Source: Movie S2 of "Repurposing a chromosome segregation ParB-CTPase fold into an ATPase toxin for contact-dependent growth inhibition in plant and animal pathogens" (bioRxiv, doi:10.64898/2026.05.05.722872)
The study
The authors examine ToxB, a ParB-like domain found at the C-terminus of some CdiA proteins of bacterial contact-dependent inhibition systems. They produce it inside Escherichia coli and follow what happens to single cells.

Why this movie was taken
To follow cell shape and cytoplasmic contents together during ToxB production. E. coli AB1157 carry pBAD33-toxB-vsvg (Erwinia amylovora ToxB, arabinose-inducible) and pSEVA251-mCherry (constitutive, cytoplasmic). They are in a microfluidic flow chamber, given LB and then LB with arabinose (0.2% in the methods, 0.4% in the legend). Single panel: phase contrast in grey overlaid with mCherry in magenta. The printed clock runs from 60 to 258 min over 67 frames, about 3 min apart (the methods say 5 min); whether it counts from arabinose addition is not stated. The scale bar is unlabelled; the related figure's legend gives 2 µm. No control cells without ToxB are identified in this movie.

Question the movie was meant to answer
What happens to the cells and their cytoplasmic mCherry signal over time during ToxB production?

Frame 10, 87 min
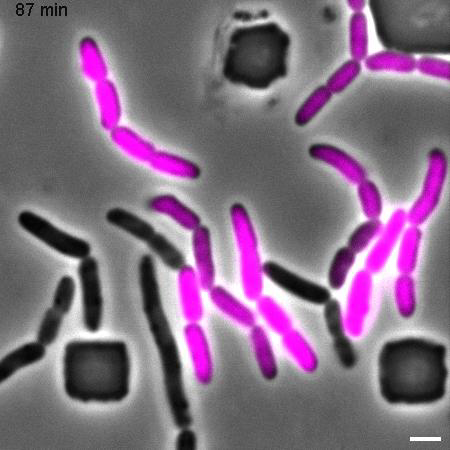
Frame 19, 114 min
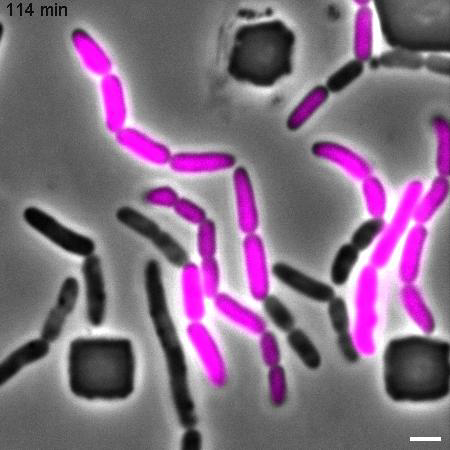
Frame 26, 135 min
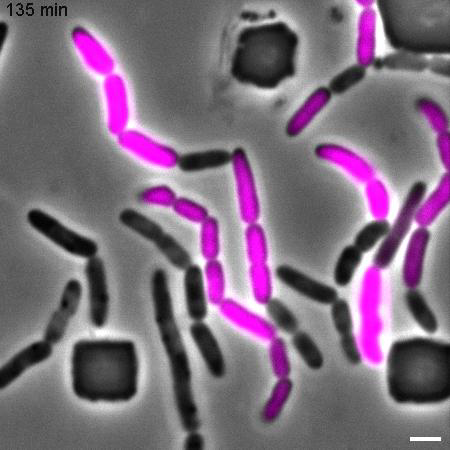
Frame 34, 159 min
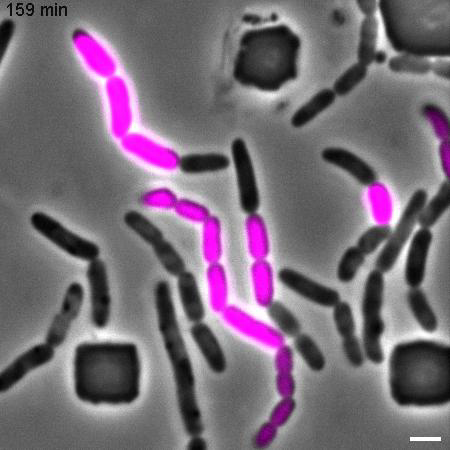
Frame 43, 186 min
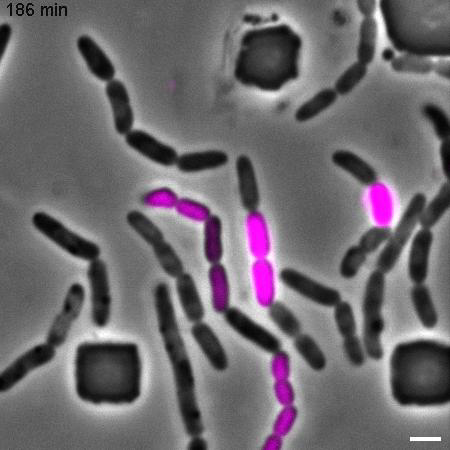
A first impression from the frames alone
Joined sisters often lose mCherry within one or two frames of each other, even when leak extents suggest separate cytoplasms. Frames show many end-to-end pairs draining together although failures across the field span more than 150 min. The simplest reading is an unfinished septum, so one breach empties both. Some pairs argue against a freely shared cytoplasm: at 216 min the lower central cell is almost empty while the upper one is still dim, and at 186 min the two draining neighbours also differ. Other joined cells are clearly discordant (first pair 72 vs 87, left sisters 126 vs 132, curved cell and sister 150 vs about 192, upper-left trio). Inference: either a narrow septal channel, a lesion at the shared septum that opens both sisters, or closely matched inherited timers. A division-site lesion would be a specific and testable mode of killing.

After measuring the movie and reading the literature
Newest joined sister cells often empty together
In one field of bacteria making the toxin ToxB, 10 of 16 newest joined cell pairs lost their contents almost together, against 1 of 13 other joined neighbours; unfinished division is the simplest reason but was not tested.

The tests that would settle the mechanism could not be run: no sister was bleached, no membrane was labelled, and no toxin-free control was filmed. What follows separates the count from its cause.

E. coli making ToxB form chains and lose their cytoplasm compartment by compartment. The first reader saw joined sisters emptying together. In this field that is real. Among 39 hand-placed compartments, 10 of 16 last-division sister pairs lost half their mCherry within one frame of each other, against 1 of 13 joined pairs of other kinship. Shuffling within chains gives 3.1 such pairs on average, and no shuffle reached 10. Six sister pairs are discordant, by 2 to 19 frames. Movie S1, a single chain, gives 2 of 4.

The cause is inferred. Five of the ten synchronous pairs have shallow necks and may each be one unfinished cell, in which joint emptying is expected. Without them 5 of 11 pairs are still synchronous (1.4 expected within chains, p=0.006). The necks of these five overlap those of discordant sisters, and one older joint with a shallow value is discordant by 13 frames, so neck depth is only a partial guide. During emptying two of the five are clearly unequal, 98 against 11 and 62 against 110; two are nearly equal; one cannot be read. A shallow pair is also unequal, so this does not prove closed septa. Matching sister brightness did not help.

A lesion at the shared septum has no direct support. The one bleb seen before emptying is on the far shoulder of the upper central cell, and its sister empties faster; the bleb need not be the leak.

The time base is uncertain. Figure S4A labels of 5, 30 and 335 min fit frames 1, 6 and 67 at 5 min per frame, as the Methods state. Its three middle labels do not fit the frames they resemble. A frame is probably 5 min, not the printed 3.

The paper reports chaining, rupture and mCherry loss but, in the passages and figures read, not sister synchrony. Figure S4E shows one PI-positive adjacent pair, and one chain with a single PI-bright cell. The nearest paper opened reports preferential LL-37 attack on septating cells; the sister count with ToxB is what remains new. My verdict: a robust count in one field, probably mostly unfinished division, with a small unexplained remainder.

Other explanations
1. Inherited matched timing (toxin dose, age), about 25% as main cause; may explain some deep pairs. For: D3 empties faster than D2 although the only visible bleb is on D2; three discordant sister pairs (A1/A2, C3/C4, H2/H3) differ by only 2-3 frames. Against: three others differ by 10-19 frames, and nine exact coincidences are tight for a timer.

2. Lesion at the shared septum, about 10%. For: would allow synchrony with unequal emptying (2 pairs). Against: 0 pairs show a leak at the shared septum; the one pre-drain bleb seen (D2, frames 51-52) is on the far shoulder. It keeps mCherry after the cell empties, so it may not be the leak. Frame spacing cannot locate the start.

3. Field-wide event or display artefact, under 5%. Cells drain from frame 5 to 56 while neighbours stay bright, which excludes bleaching. Clipping can hide early partial loss.

4. Chance alone: excluded by shuffles for the group, though single coincidences occur (K1/K3).

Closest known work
Nearest opened: PMC5509375 (passages): LL-37 preferentially attacks septating E. coli. Same: envelope failure linked to division state. Differs: external peptide; the passages read give no paired timing of cytoplasmic loss in sisters. Left as new: the count of sister synchrony during ToxB production.
PMC12440217 (opened, passages): chaining from reduced septal peptidoglycan cleavage; nothing read on sister lysis.
PMC9111525 (opened, passages): Tol-Pal and integrity in septation and elongation; no sister synchrony in the passages.
PMC8372035 (opened, keyword search): beta-lactam lysis; no relevant passage on sisters.
PMC5603902 (not opened): Z-ring constriction.
Shared cytoplasm before septum closure is established knowledge, not retrieved here. Nine searches of titles and abstracts found no report of this synchrony.

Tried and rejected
Brightness matching as a test of shared cytoplasm: too few unsaturated pairs, and no separation (synchronous log ratios 0.05-0.15, discordant K2/K3 0.15). Straight-line neck depth gave p=0.0075 and 0.0001 but was inflated at bent joints; the bend-insensitive bottleneck gave p=0.03. F3/F4 gradient as proof of a closed septum: neighbour glow. Unequal emptying as proof of separate cytoplasms: shallow C1/C2 shows it too. Not done: systematic dating of constriction, blind lineage assignment.

